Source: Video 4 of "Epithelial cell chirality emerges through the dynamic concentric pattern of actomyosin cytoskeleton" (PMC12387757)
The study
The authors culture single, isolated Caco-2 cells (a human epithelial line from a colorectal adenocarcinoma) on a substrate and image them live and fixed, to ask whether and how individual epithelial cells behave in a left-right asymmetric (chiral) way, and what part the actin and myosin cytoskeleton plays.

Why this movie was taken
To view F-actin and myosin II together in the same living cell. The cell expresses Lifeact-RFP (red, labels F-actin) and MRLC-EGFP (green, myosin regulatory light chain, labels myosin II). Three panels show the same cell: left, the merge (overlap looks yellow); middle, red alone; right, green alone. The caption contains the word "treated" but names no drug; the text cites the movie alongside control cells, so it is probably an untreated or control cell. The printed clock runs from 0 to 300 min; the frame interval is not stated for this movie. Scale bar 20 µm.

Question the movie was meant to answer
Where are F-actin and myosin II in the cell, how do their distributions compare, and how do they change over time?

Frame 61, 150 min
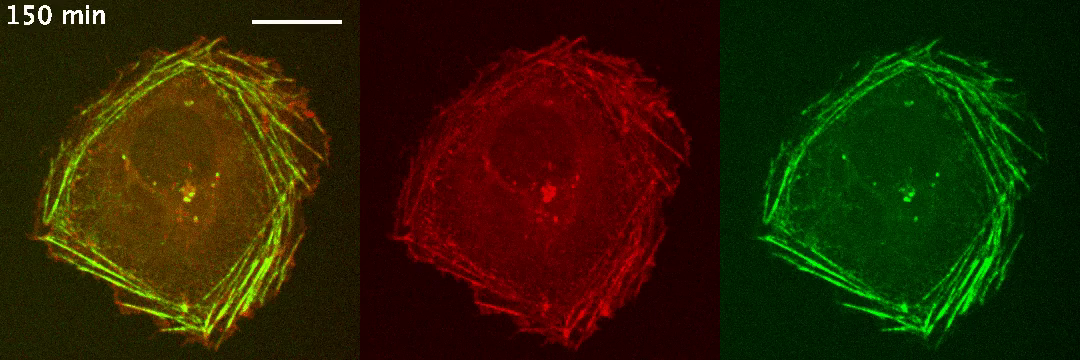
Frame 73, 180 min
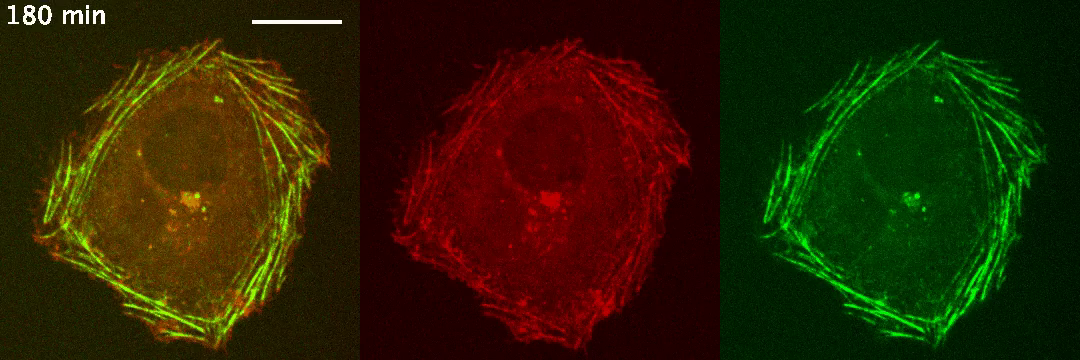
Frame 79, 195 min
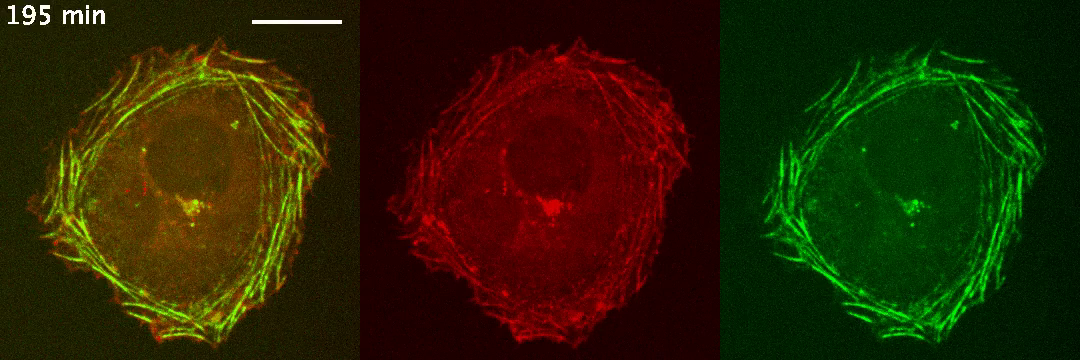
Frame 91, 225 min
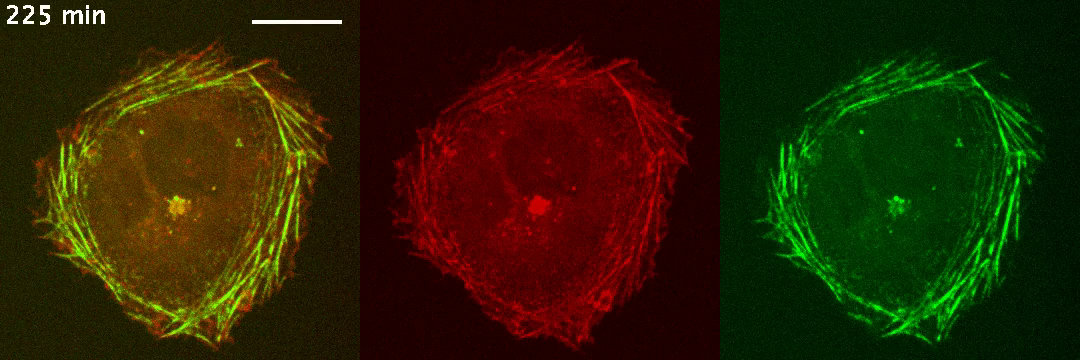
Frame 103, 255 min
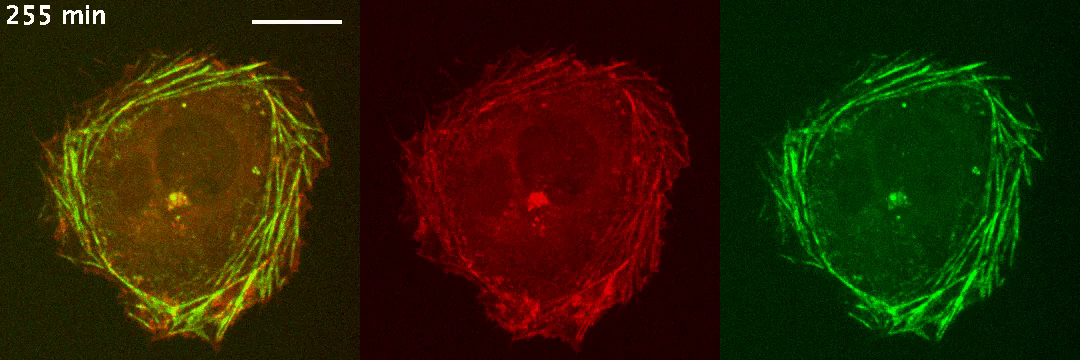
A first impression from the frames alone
A diffuse MRLC-rich cloud appears to travel clockwise along the inner face of the stationary belt. Seen in frames: a hazy MRLC patch a few µm wide, not a fibre or point-like spot, lies inside the lower-left belt at 150 min. It moves little by 180 min, then climbs at roughly 5 µm per 15 min (195, 210, 225 min) and is near the upper left by 240 min. The total path is about 20 µm if it is one structure. Neighbouring bundles do not make this journey. The notes describe only point-like tracers. Inference: myosin II itself, perhaps a cortical or dorsal patch, may circulate inside the belt, so moving myosin could carry or drive flow instead of all active myosin sitting in anchored bundles. It could also be a passive membrane fold or thicker cytoplasm carried round.

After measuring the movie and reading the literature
A myosin-rich patch drifts clockwise inside the belt
In one living Caco-2 cell, one patch about 3 µm wide, rich in the motor protein myosin, appears to drift clockwise just inside the belt of anchored fibres at about 47 degrees per hour, within the range the paper already reports for moving actin there.

What cannot be tested comes first. This is one patch in one cell, imaged every 15 min, with no height information, volume marker or second myosin movie. Whether it is a single object, where it sits in height, and what moves it are inferences.

Isolated Caco-2 cells carry two actomyosin systems. Anchored stress fibres lie at the bottom near the edge; a thinner dorsal ring lies just inside. The paper shows that dorsal actin circulates clockwise and argues that this ring turns the nucleus. The motion was filmed with actin markers, and myosin was placed in the ring using fixed cells.

A patch is there. From 195 to 300 min, in 8 of 8 images, a grainy haze about 3 µm across is visible by eye just inside the belt, with clear contrast in 7 of 8. Its position advances clockwise by 83°, a net 47°/h at 20-21 µm radius, in uneven steps. The first stage, 150-180 min, is not secure because haze merges with fibres. A search for the best clockwise path from 180 to 300 min fell on the patch with p of 0.02-0.04, but that window was chosen afterwards; longer windows were not significant, and the 135-300 min search preferred another path.

Colour speaks against the reader's passive options. Green-to-red excess is 1.3-3.1 in the 7 usable images, above cytoplasm (0.5) and debris (0.8-0.9) in all 7. It does not match stress fibres (about 1.9) closely: four images are greener, one matches and two lie between debris and fibres. Myosin enrichment is therefore supported; a composition like that of fibres is not shown, and an EGFP-MRLC aggregate remains possible.

Speed fits transport with the surrounding flow. A granule pair at similar radius moves at 41°/h and a deeper granule at 27°/h. Published control profiles include this value, though their spread is wide. In Video 5 an actin-dot ring shifts clockwise at a roughly similar rate, but the correlation is weak. Nothing here shows that the patch drives flow.

The passages and figures read do not describe a moving myosin patch, though a moving actomyosin ring is the paper's own conclusion. Three literature searches and a fourth returned no report of this exact case. What is left as new is one live example consistent with the authors' model. Two-colour 3D imaging each minute, with a photobleached mark on the patch and several cells, would show whether it is one lasting object.

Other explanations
1. Unrelated patches appearing in sequence, or a travelling activity wave (about 18%). For: 15-min gaps, many patches of similar strength, uneven steps, non-significant longer windows. Against: present at 8 of 8 time points, near-constant radius, speed like that of a nearby granule.

2. EGFP-MRLC aggregate, debris or endosome cluster carried with the flow (about 10%). For: very green in 4 of 7 frames with little Lifeact, two frames nearer the debris ratio; debris is known to circulate there. Against: debris in this cell is 0.8-0.9 and compact; the patch is grainy and changes shape.

3. Thicker cytoplasm or membrane fold (about 8%). For: hazy look; the sister protocol uses a maximum projection. Against: added cytoplasm should give a ratio near 0.5, and the patch gives 1.3-3.1. A fold rich in cortical myosin is not excluded.

4. Remodelling inner fibres seen as haze (about 4%). For: the belt remodels and fibre signal can leak past the mask. Against: distinct from fibres by eye in most crops.

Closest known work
Nearest opened: PMC12387757 (the source). Same: cell type, clockwise direction, place and approximate speed for dorsal F-actin, with fixed myosin in the same ring. Left as new: a live MRLC-rich patch at successive clockwise positions, n = 1.

Abstracts only, not opened: PMC4932180, myosin clusters rotate in fission-yeast cytokinetic rings; differs, cytokinesis. PMC5783953, theory in which actomyosin-dense regions move as a localised front; differs, a model without circular transport. PMC5636809, travelling band of myosin contractility in starfish oocytes; differs, biochemical wave. PMC6432717, circular actin in confined single epithelial cells; differs, no moving myosin patch in the abstract.

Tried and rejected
Fixed-depth polar kymographs: deep bands show cytoplasmic rotation in both colours, but near the belt fibre remnants dominate and the patch gives no clean line. Fibre-masked blob maxima: too many similar peaks. Best-path search over 135-300 and 0-300 min: not significant. Automatic nucleus segmentation failed in most frames, so no nuclear rate is claimed. The five extra movies lack a myosin label, so neither a repeat nor a blebbistatin control could be measured.

